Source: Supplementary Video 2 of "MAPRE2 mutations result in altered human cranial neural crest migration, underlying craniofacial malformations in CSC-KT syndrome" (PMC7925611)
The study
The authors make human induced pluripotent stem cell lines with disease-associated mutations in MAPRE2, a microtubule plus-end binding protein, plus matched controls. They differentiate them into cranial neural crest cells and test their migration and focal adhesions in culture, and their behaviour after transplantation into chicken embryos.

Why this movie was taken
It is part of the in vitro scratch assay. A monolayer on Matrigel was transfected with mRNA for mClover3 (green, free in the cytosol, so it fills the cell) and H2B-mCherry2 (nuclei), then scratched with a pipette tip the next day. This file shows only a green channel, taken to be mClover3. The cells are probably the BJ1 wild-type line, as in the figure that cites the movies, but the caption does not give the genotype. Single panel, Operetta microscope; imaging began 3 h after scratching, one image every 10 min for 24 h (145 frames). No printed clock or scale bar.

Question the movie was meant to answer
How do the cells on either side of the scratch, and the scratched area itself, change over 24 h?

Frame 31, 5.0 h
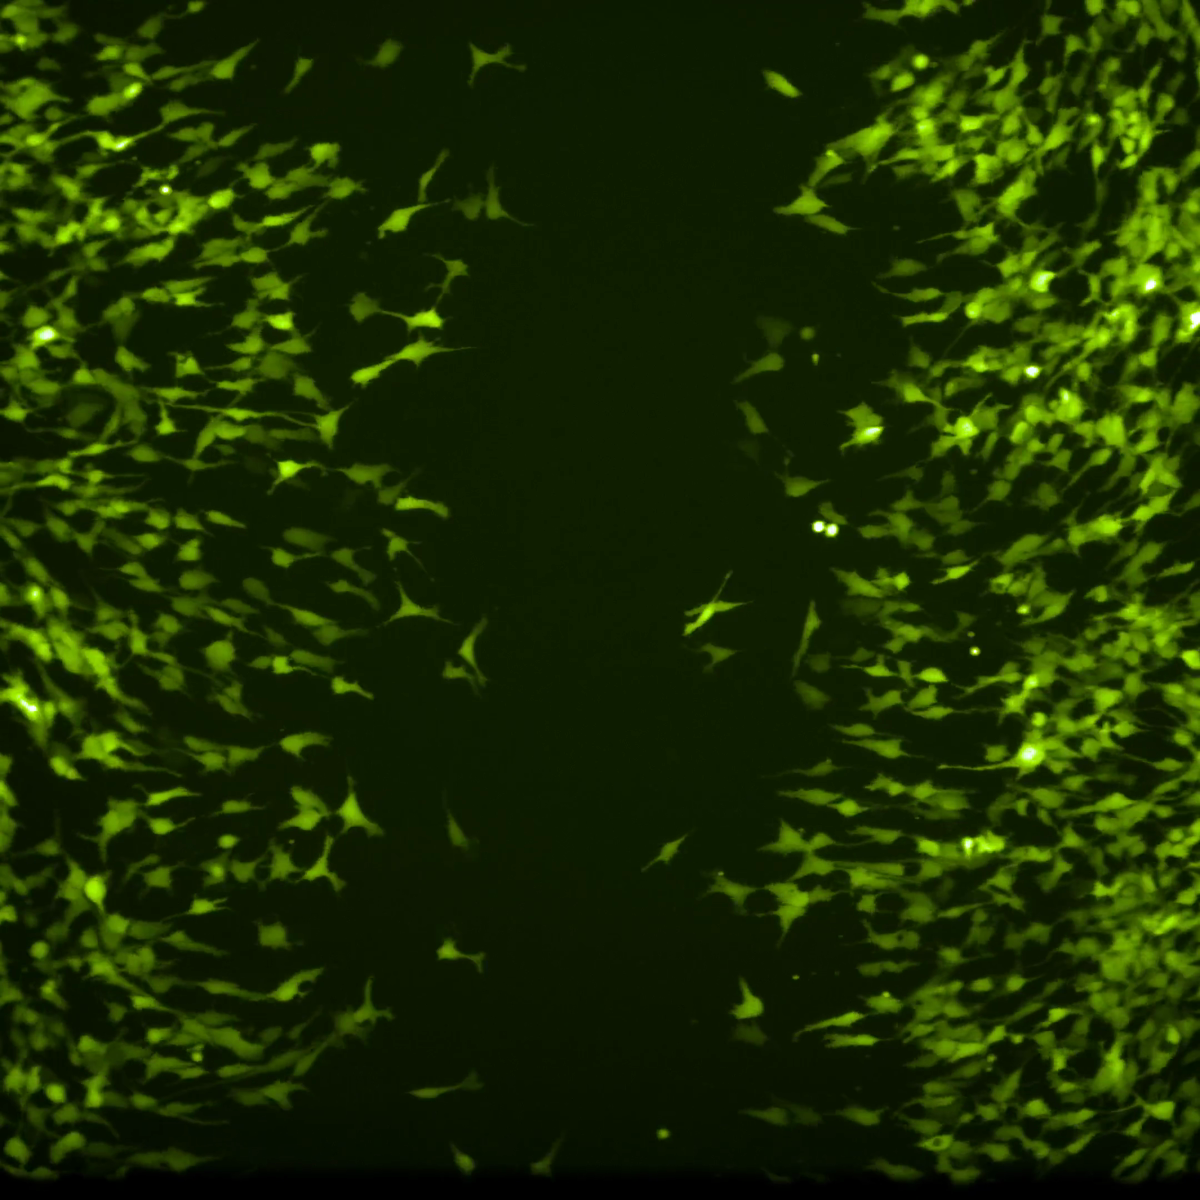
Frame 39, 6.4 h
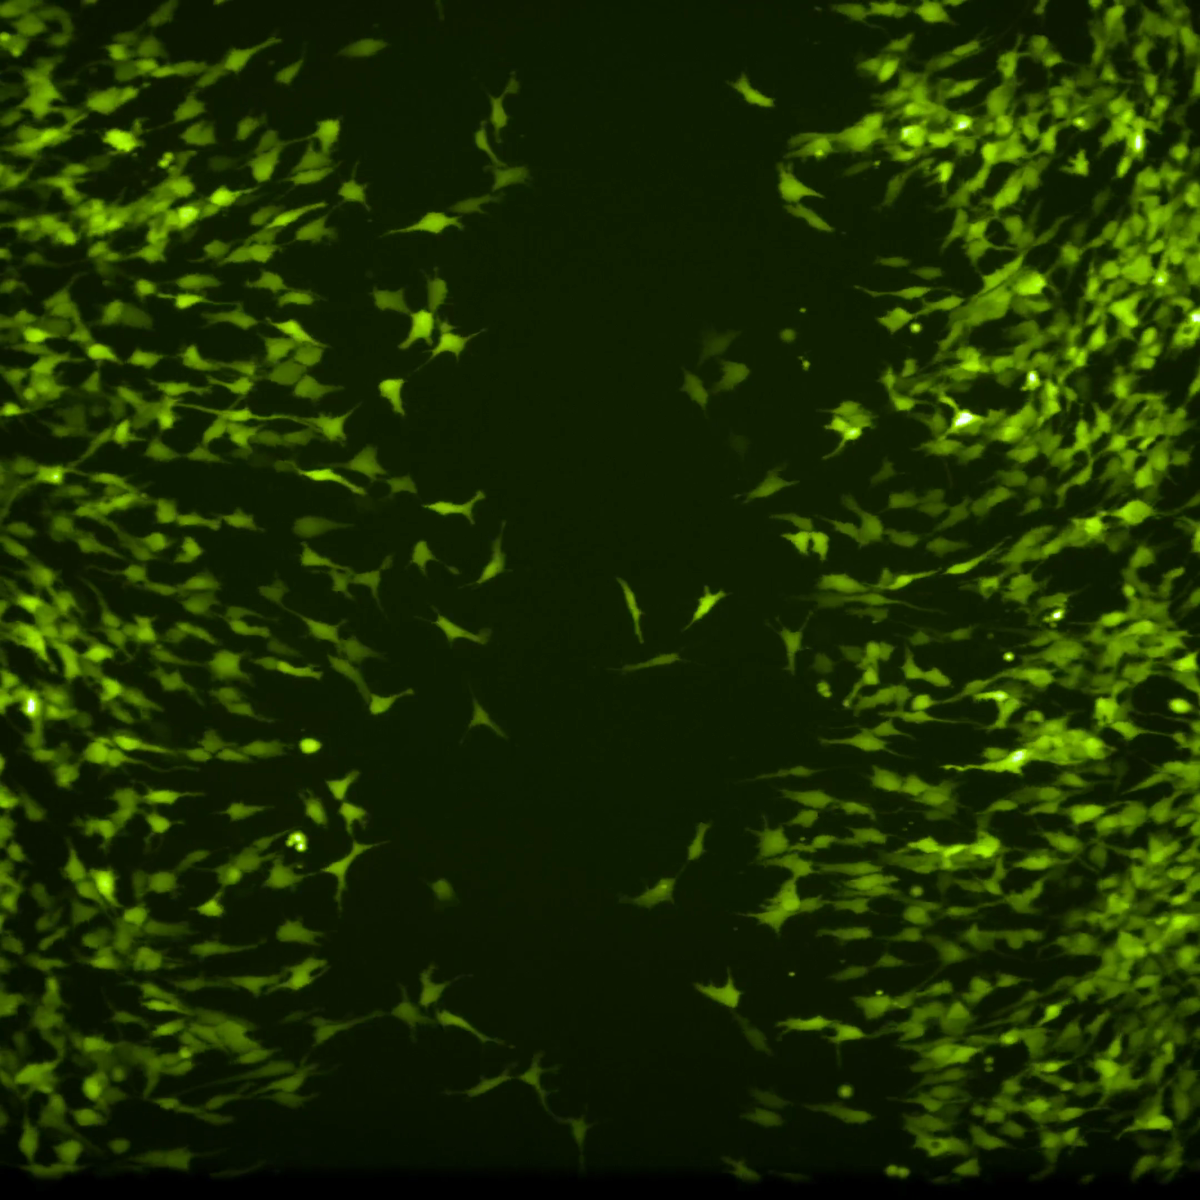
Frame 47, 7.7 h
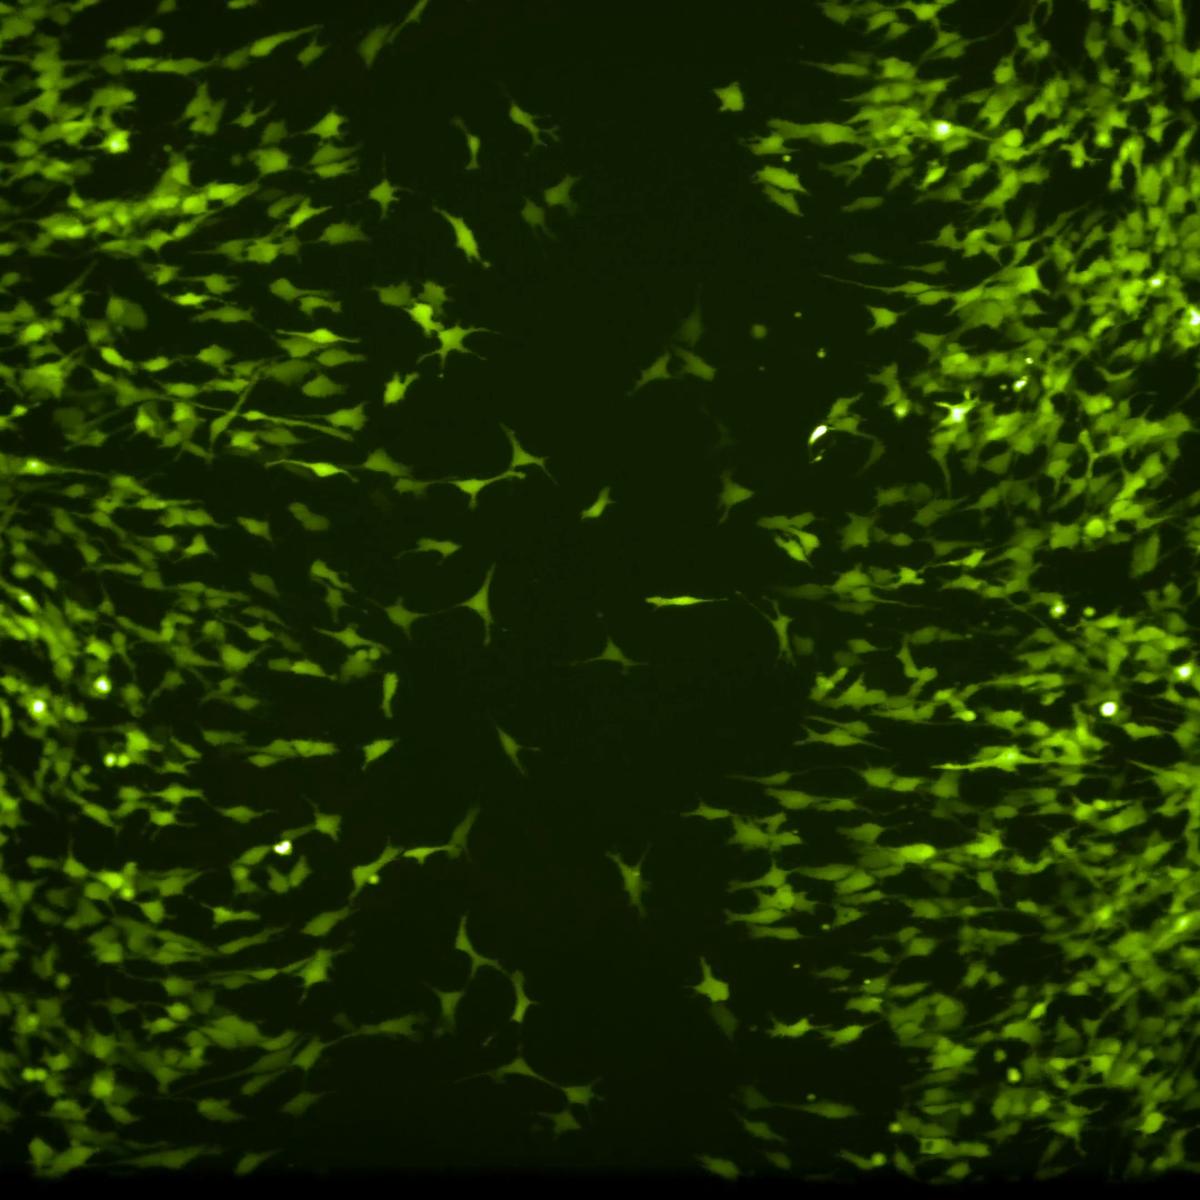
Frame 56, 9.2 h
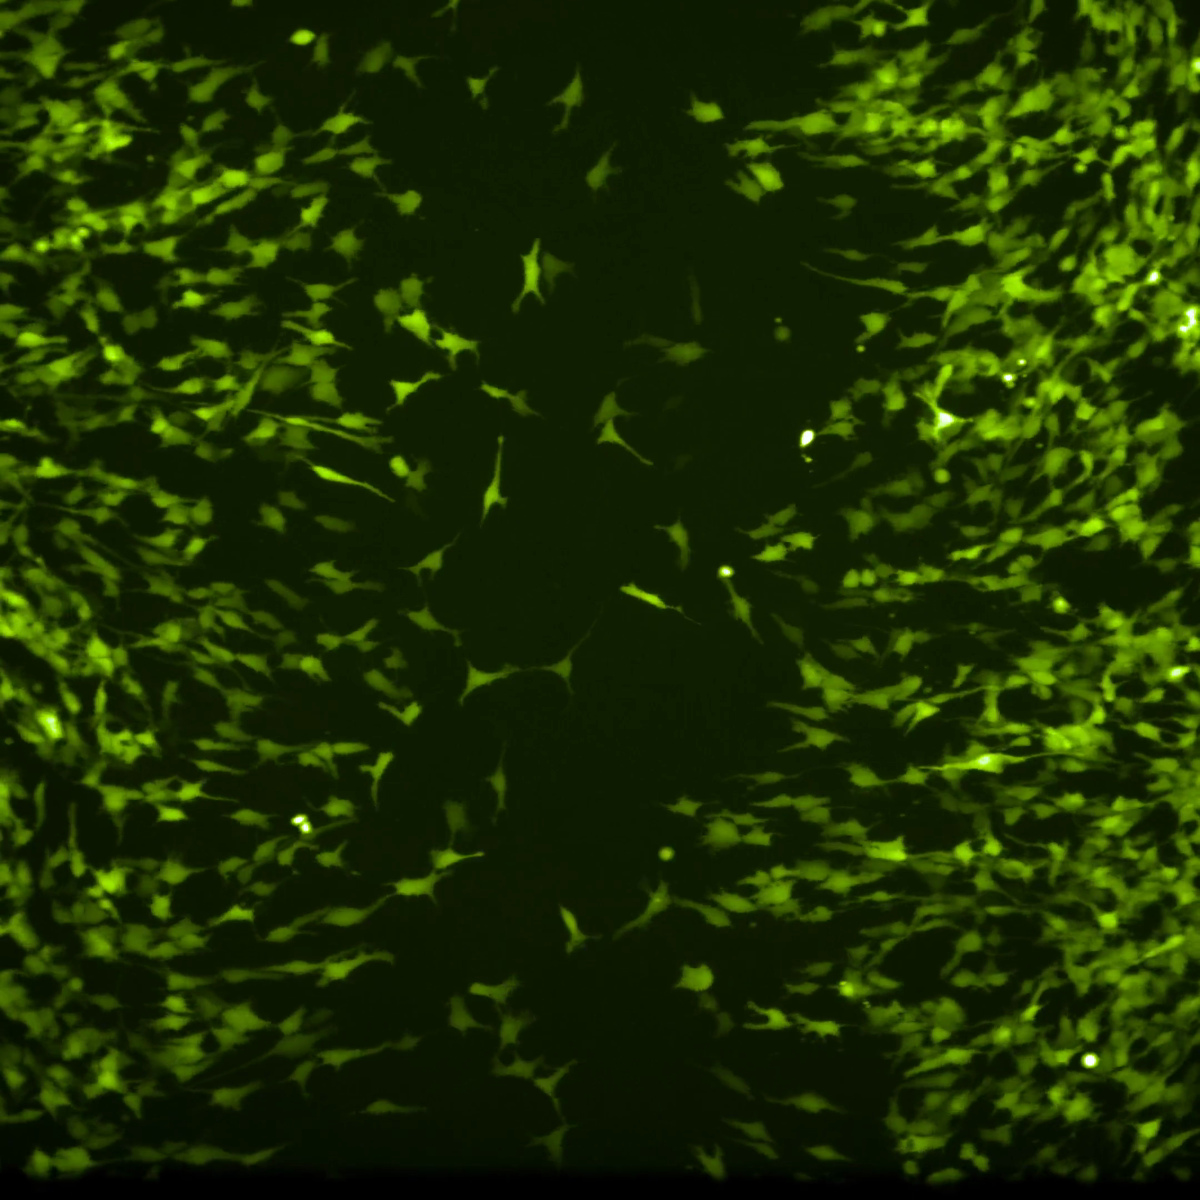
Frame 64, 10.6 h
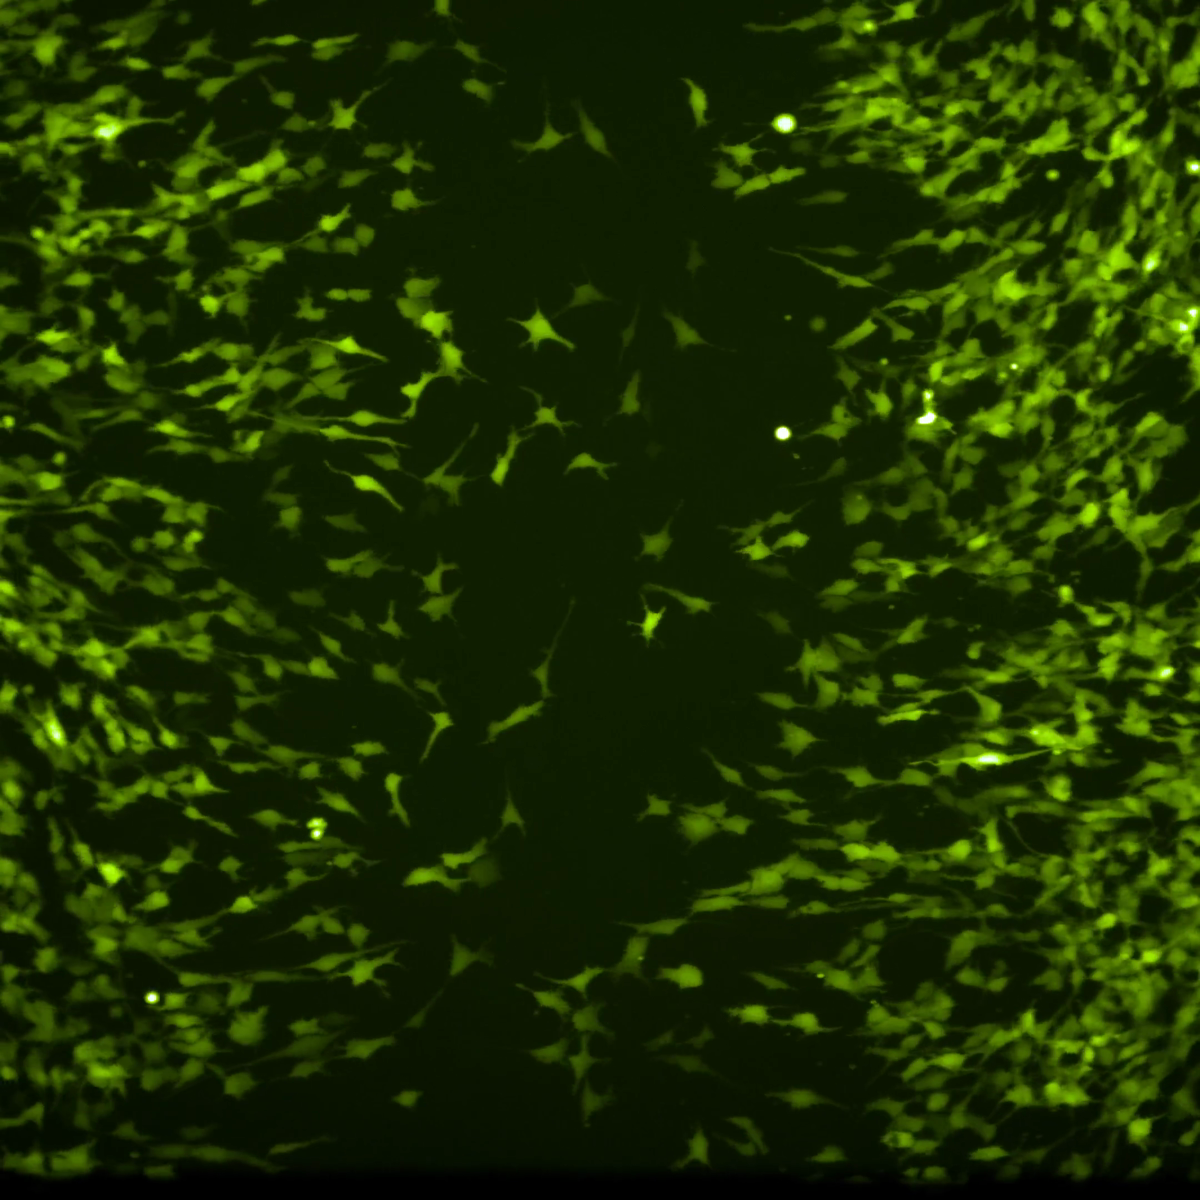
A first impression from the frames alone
Sister cells from an early division may stay together for about 18 h and then divide almost in step, building a row of cells. Seen: a front cell forms a round doublet at 5.0 h and its daughters re-spread as close neighbours. A small group of two or three cells then appears at nearly this place in almost every sampled frame (6.4, 9.6, 12.3, 14.3, 17.6, 19.8 and 21.8 h), drifting only a few cell widths into the gap. At 23.0 h two neighbours there are round, by 23.2-23.3 h both are doublets, and by 24.0 h elongated cells form a touching row across the wound. Inference: if these are the 5.0 h daughters, kinship could explain both the long-lasting group and the near-synchronous divisions. Some stable clusters would then be small clones rather than products of adhesion or co-attraction between unrelated cells. Established: sister cells in culture often have correlated cycle times. The notes describe the trio, the 5.0 h division and the 23 h divisions separately and do not link them. Identity across the gaps is unproven, and a third cell is present for part of the time.

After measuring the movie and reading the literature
Two sister cells stay close, divide together
In one pair, continuous tracking shows that two human neural crest cells born from a division at 5 h stayed within a few cell widths of each other and divided 10 min apart 18 h later, whereas 12 of 14 other sister pairs that could be followed for 12 h moved further apart than this pair ever did.

A cell at the right edge of the scratch divides at 5.0 h, and the first reader wondered whether its daughters were the neighbours that divide together near 23 h. They are. Both carry more green protein than their neighbours, a natural tag, and can be followed to the end of the movie. The paper's other two movies are the nuclei and brightfield of this same field. Nuclear tracking joins the same cells, and brightfield shows all three divisions. The sisters divide after 18.0 and 18.2 h, ten minutes apart. This is one pair; no other movie offers an independent field.

The pair was close but not glued: 14 px apart at birth, about 55 px at most before dividing. Nor was the group one clone. A dimmer neighbour divided at 3.7 h, and its daughters stayed together beside the bright pair for about 14 h; another dim cell joined later.

Does kinship explain closeness? In general, no. Of 14 other early sister pairs trackable for 12 h, 12 moved more than 56 px apart at some time, though 4 were within that distance at 12 h. One of the two that stayed is the dim pair in the very same spot, which hints at something about the place. Compared with unrelated neighbours matched 1 h after division, sisters were further apart 2 h later (48 against 35 px, n=147) and no different from 6 h on. The early excess may be re-spreading after mitosis, because it vanishes when matching starts at 2 h. Matching from 4 h gives a weak trend the other way, p 0.01-0.02, uncorrected. Few unrelated pairs stayed as near throughout as the focal one (6 of 65), though 22 of 65 ended as near.

Does kinship explain the shared timing? Plausibly, but this is untested here: I could not verify a second sister pair through both second divisions. Similar cycle lengths in sisters are established. The dim neighbours did not divide in those two frames, but one was in metaphase 40-50 min later, neighbouring divisions lean non-significantly towards clustering, and chance alone would give such agreement about 8% of the time (rough).

The row has a plain cause: gap divisions generally lie along the wound-crossing direction (67% of 115 within 30 degrees).

Fig. 3, the supplement and the text passages I found report migration speed, not lineages. In chick neural crest most sisters disperse and a few stay close. The link between the divisions is now firm; its meaning is one more case of known behaviour.

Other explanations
1. The cells dividing near 23 h are not the 5.0 h daughters: rejected (under 2%) by two traces.
2. Sisters actively stay together (adhesion or a lasting bond): about 12%. For: sisters matched to neighbours from 4 h after birth stay somewhat closer (mean rank 0.35-0.40, p 0.01-0.02, n 25-48). Against: uncorrected and limited to pairs the tracker kept; not significant when matching starts at 2 h (p 0.08-0.69) or 3 h (p 0.06-1.0); from 1 h the opposite holds at 2 h and 4 h later (48 v 35 px, rank 0.70, n 147; 55 v 42 px, rank 0.65, n 105), then no difference at 6-15 h (n 78 falling to 7). The early excess may be ordinary re-spreading after mitosis, since it is absent from 2 h on.
3. Synchrony from shared place, or chance, rather than lineage: about 20%. For: one pair only; about 8% chance expectation; a nearby dim metaphase at frame 144. Against: the dim neighbours did not divide in the same two frames. Field-wide, 32 of 318 divisions had another within 60 px and one frame, null 22 (95% 12-33.5), inconclusive and leaning towards local clustering.
4. The cluster is one clone: rejected as a full account, as a second division and a later arrival contribute cells. Whether the two mothers were related is unknown.

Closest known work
Nearest: PMC7994390 (opened), chick caudal hindbrain neural crest in vivo. Sisters typically far apart after separation; 3 of 11 photoconverted clones stayed in close proximity, 8 of 11 dispersed. Same: most sisters separate, a minority stay close. Differs: chick, in vivo, no cycle timing reported in the passages read.
PMC13473582 (opened), human bone marrow stromal colonies: states that sister correlation in division time has been reported since the 1950s; divisions within a generation are more synchronised than an uncorrelated model predicts although sisters are a median 0.43 mm apart. Same: timing agreement does not need closeness. Differs: cell type, no wound.
PMC7018508 (opened): cycle lengths similar in sisters across many cell types. No neural crest.
PMC5702049 (abstract only): intestinal organoids, 70% of sisters stay neighbours.
Left as new: one documented human iPSC-derived neural crest pair in a scratch with both cycle lengths. I found none in my searches, which see only titles and abstracts of open papers.

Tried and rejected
Misidentification of the pair: rejected by two traces. Group as a single clone: rejected. General rule that sisters stay closer than matched neighbours: against it at 2-4 h, no difference at 6-15 h; weak opposite trend only when matched from 4 h. Field-wide coincidence of neighbouring divisions: 32 v null 12-33.5, not significant. A second sister pair with both second divisions: candidates (101 v 125 frames; 119 v 54) were not convincing on viewing and, if true, would speak against synchrony. Limits: the focal first division itself failed the brightening filter, so the 318 detected divisions favour strongly brightening mitoses and the detector misses real ones; under a looser filter a random montage held some false detections. All 14 long-tracked pairs start from a visible mitosis, but their later identity was checked only at about ten time points each. Track loss is heavy: sister comparisons fall from 222 pairs to 7 by 15 h.

